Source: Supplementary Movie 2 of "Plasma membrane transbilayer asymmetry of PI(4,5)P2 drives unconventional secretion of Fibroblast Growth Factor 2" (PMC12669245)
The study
The authors make artificial lipid vesicles and use the lipid kinase PIP5K1C, added from outside, to convert the lipid PI(4)P into PI(4,5)P2. They use such vesicles to study membrane pore formation by FGF2. No cells are present in this movie.

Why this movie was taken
It is a control for the kinase step. A giant unilamellar vesicle (GUV) with a plasma membrane-like lipid mix containing 5 mol% PI(4)P was immobilised on glass. Mg2+, ATP, PIP5K1C and the small (about 1 kDa) tracer dye Alexa-647 were added at time 0; FGF2 is not listed among the additions. Left panel: Rhodamine-PE, a membrane marker (red). Middle: Alexa-647 tracer in the surrounding solution (gray). Right: the two channels merged. Confocal, 63x objective, one frame per minute; the printed clock runs from 00:01:30 to 00:15:30 (h:min:s). Scale bar 10 µm.

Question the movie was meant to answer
What happens to the vesicle membrane and to the distribution of the tracer, inside versus outside, over the course of the kinase reaction?

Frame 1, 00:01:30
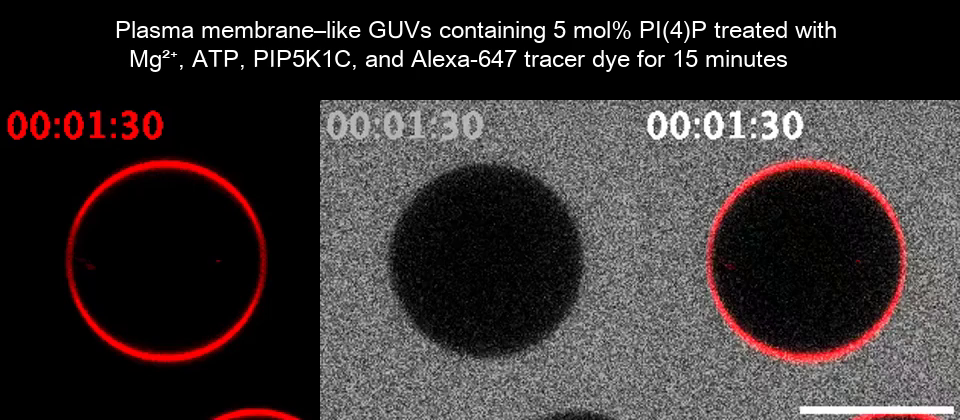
The giant vesicle is a single closed bilayer, about 13 µm across, that stands in for the plasma membrane without any cell machinery. PIP5K1C, added from outside, uses Mg2+-bound ATP to phosphorylate the 5-position of PI(4)P, making PI(4,5)P2. Since the enzyme and ATP should not cross an intact bilayer, it presumably works on the outer leaflet. In cells, PI(4,5)P2 recruits FGF2 to the inner leaflet of the plasma membrane, where FGF2 oligomerises into a membrane pore (PMC10945597); the vesicle turns this geometry inside out. With no FGF2 listed, the experiment asks whether the kinase reaction alone, by adding negative charge or by protein binding, makes the bilayer leak.

Ninety seconds in, the membrane is sealed: Rhodamine-PE traces an unbroken, round contour, and Alexa-647 fills the bath but leaves the lumen dark, at about 7% of the bath signal, as it also does in the neighbouring vesicle at the edge of the field. Many pores or a wide hole would probably fill a lumen this size with the 1 kDa dye within minutes; a single molecular-scale pore would take far longer. The weaker Rhodamine-PE signal on two opposite flanks is probably polarised excitation of oriented dye rather than lipid domains. The faint specks inside are probably trapped lipid. Nothing here reports PI(4,5)P2, so the extent of conversion cannot be read from this movie.

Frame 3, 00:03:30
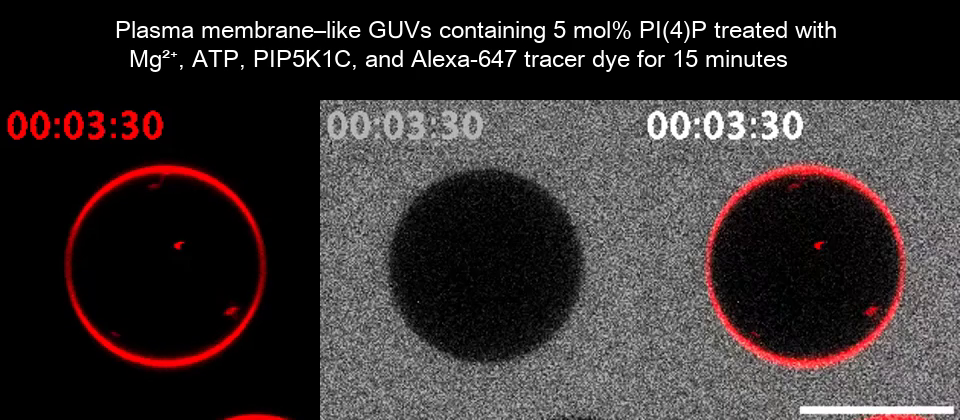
The bilayer still holds back Alexa-647 two minutes further into the kinase reaction: the lumen stays as dark as before, and the vesicle keeps its round outline and diameter. Any PI(4,5)P2 made so far, and any bound PIP5K1C, has not opened a lasting pathway for a 1 kDa molecule.

What has become more prominent is Rhodamine-PE-rich membrane on the inner side. A branched strand joined the inner face at 2:30, and now a short tail hangs from another part of the wall, with brighter fragments elsewhere in the lumen. My earlier reading of trapped lipid is therefore incomplete, since some of this material seems attached to the bilayer. It may be thin inward tubules, crossing the optical section as dots. Mg2+ or kinase binding to the outer leaflet, or slight osmotic deflation freeing spare membrane, could favour them. Pre-existing internal lipid drifting through the focal plane remains possible, because the structures change place in every frame.

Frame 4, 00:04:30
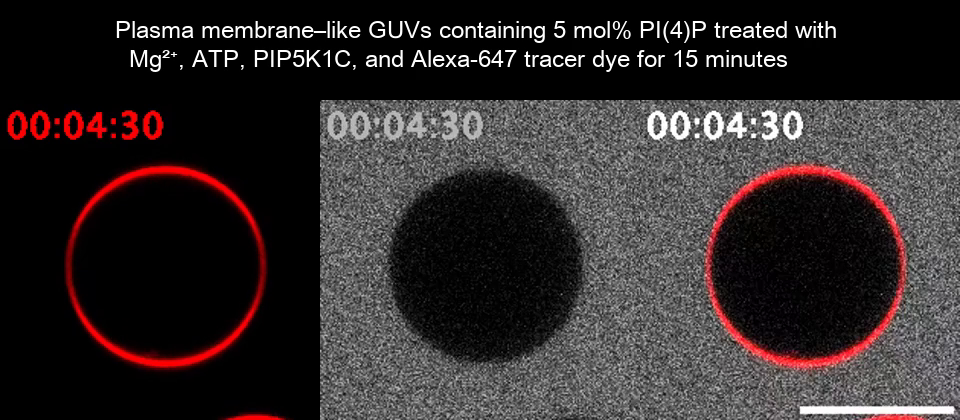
The bilayer remains a closed barrier four and a half minutes into the kinase reaction: the lumen excludes Alexa-647 as well as before, and the Rhodamine-PE contour is unbroken, round and of the same diameter.

What changed is the internal membrane. The Rhodamine-PE fragments and the short tail seen a minute ago are essentially gone from this section, leaving the lumen almost clear. Lipid structures this small, floating free or tethered to the wall, can diffuse out of a thin confocal slice well within a minute, so they have probably moved above or below the plane. Reabsorption of tubules into the wall is also possible, since they would hold too little lipid to enlarge the vesicle visibly. My 3:30 note gave too much weight to their prominence: the disappearance argues against a steady build-up of inward tubules driven by PI(4,5)P2 or bound PIP5K1C, at least in this plane.

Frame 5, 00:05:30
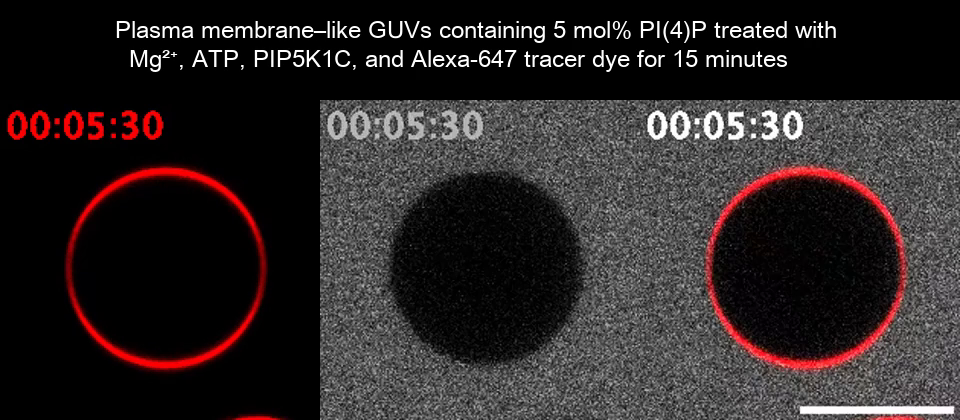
The vesicle did not visibly change over this minute: at five and a half minutes of kinase reaction the bilayer still excludes Alexa-647, and Rhodamine-PE traces the same closed, round contour. The bath signal has fallen by about a quarter since 1:30, mostly over the last two minutes, and the faint lumen signal has fallen in the same proportion, staying near 7% of the bath. That residue therefore behaves like stray light from the bath, not like dye gathering inside. The vesicle also holds far too little volume to drain the bath, so the dip must come from uneven mixing of the recently added tracer or from imaging variation.

The lumen also stays essentially free of Rhodamine-PE-rich fragments in this section for a second frame. That further weakens the idea of inward tubules building up steadily as PI(4,5)P2 forms, and fits lipid that has left the focal plane, though reabsorption is still possible. The steady diameter gives no sign of lysis or of large membrane loss. If PIP5K1C is converting PI(4)P as intended, adding one phosphate to a minor lipid's headgroup would leave the hydrophobic core, the actual barrier to this dye, intact.

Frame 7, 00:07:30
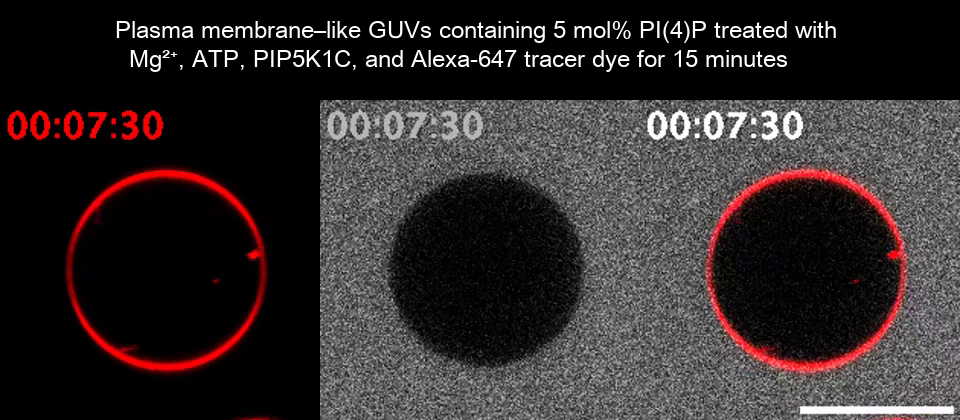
The bilayer is still sealed seven and a half minutes into the kinase reaction. The lumen excludes Alexa-647 up to the Rhodamine-PE contour, within optical blur, including beside the places where lipid touches the wall, so those contacts are not lasting leaks. The bath signal stayed low at 6:30 and has now only partly recovered, to nearly 90% of its starting level. The lumen followed it in proportion, so the bilayer held while the tracer signal outside varied.

Rhodamine-PE-rich lipid has returned to the section. Two small pieces appeared at 6:30, one against the inner wall. Now a brighter clump abuts the wall, with a speck in the lumen and faint strands near two other stretches of membrane. This coming and going favours small lipid structures drifting through the focal plane over the reabsorption I left open at 5:30. Whether the clump is joined to the bilayer or only resting on it cannot be resolved; short tubules swinging on a tether remain possible. With no steady increase and an unchanged diameter, nothing ties them to PI(4,5)P2 production.

Outside, a small Rhodamine-PE-bearing body lay close to the vesicle at 6:30 and is gone now. It is probably lipid debris or a small vesicle drifting in the bath, since the giant vesicle lost no visible size.

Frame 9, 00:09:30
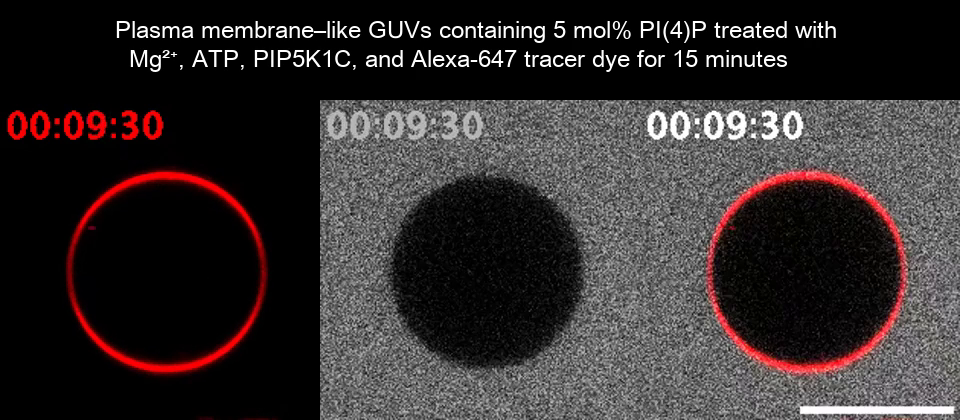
The bilayer is still a tight barrier nine and a half minutes into the kinase reaction: the lumen excludes Alexa-647 as before, and Rhodamine-PE marks a closed, round wall of unchanged diameter. The bright lipid clump that abutted the wall was gone by 8:30, and the membrane there is continuous with no dye behind it, so the contact left no visible lasting defect. Only a faint speck near another part of the wall is back in the section now. This second clearing fits mobile internal lipid passing through the focal plane, and again shows no accumulation that would follow PI(4,5)P2 production.

The dark lumen sets a limit on any leak. By a rough diffusion estimate, one pore about 2 nm wide, open since 1:30, would by now have raised the lumen by about 7% of the bath signal if the dye passed freely, but only by a few tenths of a percent if the dye had to squeeze through. The lumen has stayed within about 0.3% of the bath signal, so many pores, a wide hole or one freely passing pore are unlikely, while a single narrow or brief one could still be missed.

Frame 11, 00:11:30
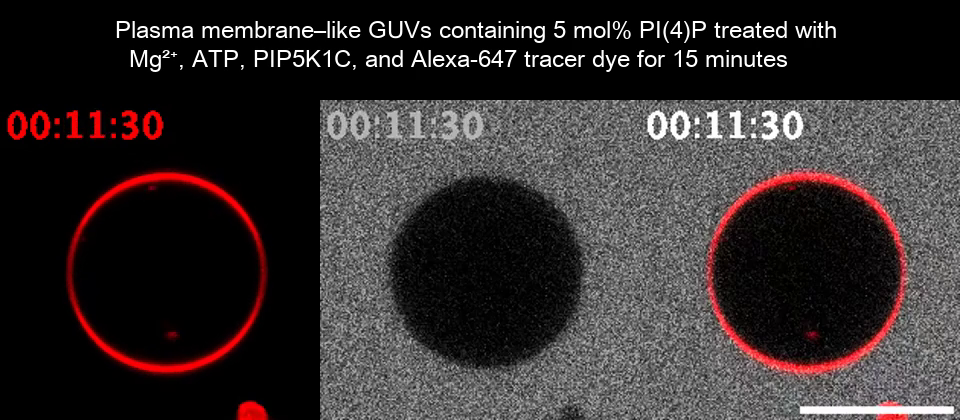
The bilayer remains closed eleven and a half minutes into the kinase reaction: the lumen excludes Alexa-647 as before, and the Rhodamine-PE wall keeps its round shape and diameter. Neither the lipid conversion so far, whatever its extent, nor any bound PIP5K1C has produced measurable leakage.

The internal lipid made another brief visit. At 10:30 a bright, irregular clump lay against the inner wall with a small fragment beside it. A minute later both had left that spot, and only faint specks remained, one deeper in the lumen and others close to the wall elsewhere. This third come-and-go again fits a few mobile lipid pieces crossing the section, although a tethered structure swinging through it is still possible.

Outside, a small lipid body has entered the field. It is filled with Rhodamine-PE and displaces the tracer, so it is probably a multilamellar vesicle or lipid aggregate drifting in the bath. Nothing shows that it budded from the giant vesicle, which lost no visible size.

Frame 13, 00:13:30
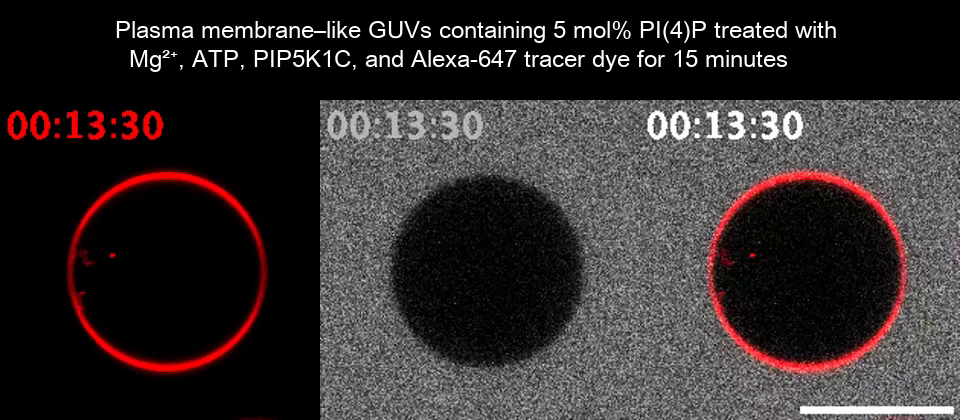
The bilayer still holds thirteen and a half minutes into the kinase reaction. The lumen excludes Alexa-647 as before, and the Rhodamine-PE wall stays closed, round and unchanged in diameter, so there is still no sign that lipid conversion or any bound PIP5K1C makes the membrane measurably leaky.

The internal lipid cleared from this section completely at 12:30, then reappeared within a minute as a faint, irregular strand and a short piece close to one flank of the wall, with a compact bright speck deeper in the lumen. Because these pieces arrived together in one region, they could be parts of a single flexible strand or tubule crossing the slice several times, rather than separate fragments. Whether it is anchored to the wall cannot be resolved. The fully empty frame again argues against progressive tubule growth as PI(4,5)P2 forms.

Outside, the small lipid body was gone from the field by 12:30, which fits loose debris drifting in the bath.

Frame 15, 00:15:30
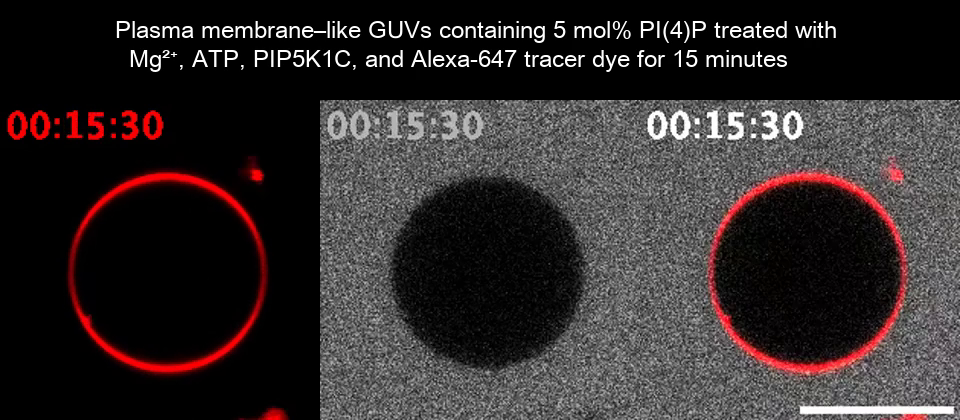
The vesicle ends the recording as it began, a sealed bilayer. After fifteen and a half minutes with PIP5K1C, Mg2+ and ATP, the lumen signal is still about 7% of the bath signal, and Rhodamine-PE marks a closed, round wall whose diameter has stayed constant to within about 1%. The kinase treatment therefore causes no measurable leak in this vesicle, so dye entry over a similar time in a matched FGF2 experiment could not simply be blamed on this step; slower leakage lies beyond this recording. The movie does not show how much PI(4,5)P2 formed, and a single narrow or brief pore could still be missed.

The internal lipid stayed mobile. By 14:30 a speck and a wall-side clump lay about 5 µm further along the membrane with similar spacing, so they may be linked, and close to where the 10:30 clump had been; now only a small bump remains on the inner wall. Any anchor would have to slide in the fluid bilayer. Again, nothing accumulates.

Outside, a Rhodamine-PE-rich body appeared near the vesicle, and another at the field edge, probably drifting lipid debris, since the vesicle lost no visible size.

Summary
The giant vesicle, about 13 µm across, is a cell-free stand-in for the plasma membrane. PIP5K1C uses Mg2+ and ATP to phosphorylate PI(4)P to PI(4,5)P2, presumably in the outer leaflet, since neither enzyme nor ATP should cross an intact bilayer. Adding a phosphate to a minor lipid's headgroup should leave the hydrophobic core, the barrier to Alexa-647, intact.

The bilayer behaved that way. From 1:30 to 15:30 the lumen excluded the tracer, and Rhodamine-PE marked a closed, round wall whose diameter stayed constant to within about 1%. The bath signal fell by a quarter by 5:30, stayed low at 6:30 and mostly recovered by 9:30. The lumen followed in proportion, at 6.6–6.9% of the bath throughout, as expected for stray light from outside.

Only accessory lipid changed. Rhodamine-PE-rich pieces came and went inside the vesicle: prominent at 3:30, nearly absent at 4:30, against the wall at 7:30, absent at 12:30, and reduced to a small bump at 15:30. They did not accumulate. Outside, lipid bodies appeared at 6:30, 11:30 and 15:30, probably drifting debris.

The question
During the kinase treatment the vesicle membrane stays continuous, round and stable in size, and the tracer stays outside. The lumen at 15:30 is as dark, relative to the bath, as at 1:30, with 4:30, 7:30 and 11:30 showing the same in between. The movie answers this clearly for one vesicle over 15 minutes: the treatment produces no measurable leak.

Companion movies show that the assay can detect a leak. A vesicle made with PI(4,5)P2 and given the same kinase mix also stayed dark inside for 15 minutes. In three vesicles with FGF2-GFP the lumen stayed dark until roughly 40 minutes or more after FGF2 addition, then rose to 60–80% of the bath, within a minute in two of them.

Its bearing on PI(4,5)P2 itself is only partial. No probe reports conversion, the neighbouring vesicle is visible mainly early on, and 15 minutes is shorter than the delays seen with FGF2. A single narrow or brief pore could also escape detection.

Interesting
First, the mobile internal lipid (3:30, 7:30, 13:30) could be trapped fragments or flexible inward tubules sliding along the wall. I favour pre-existing lipid, with moderate confidence, because some was present at 1:30 and none accumulated, and the companion PI(4,5)P2 vesicle shows similar passing specks. Elsewhere, freshly electroformed charged vesicles carry inward buds and tubes with no protein added (PMC6081385), so tubules would not by themselves implicate the kinase. Fast z-stacks, photobleaching for lipid exchange with the wall, and controls without ATP or with dead kinase would separate these.

Second, Rhodamine-PE stays brighter on two opposite arcs along a fixed axis. I am fairly confident this is polarised excitation of oriented dye, because the companion vesicle shows the same axis and strength, so the pattern is no evidence of domains. Domains hidden in the saturated bright arcs, or too small to resolve, remain possible. Rotating the polarisation should rotate the pattern; a phase-selective dye would test for domains.

Third, the lipid bodies outside at 6:30, 11:30 and 15:30 could be loose debris or small vesicles clustered by Mg2+ or kinase binding to anionic lipid. Clustering is a low-confidence guess. Counting bodies with and without kinase, ATP or Mg2+, alongside a PI(4,5)P2 probe, would test it.

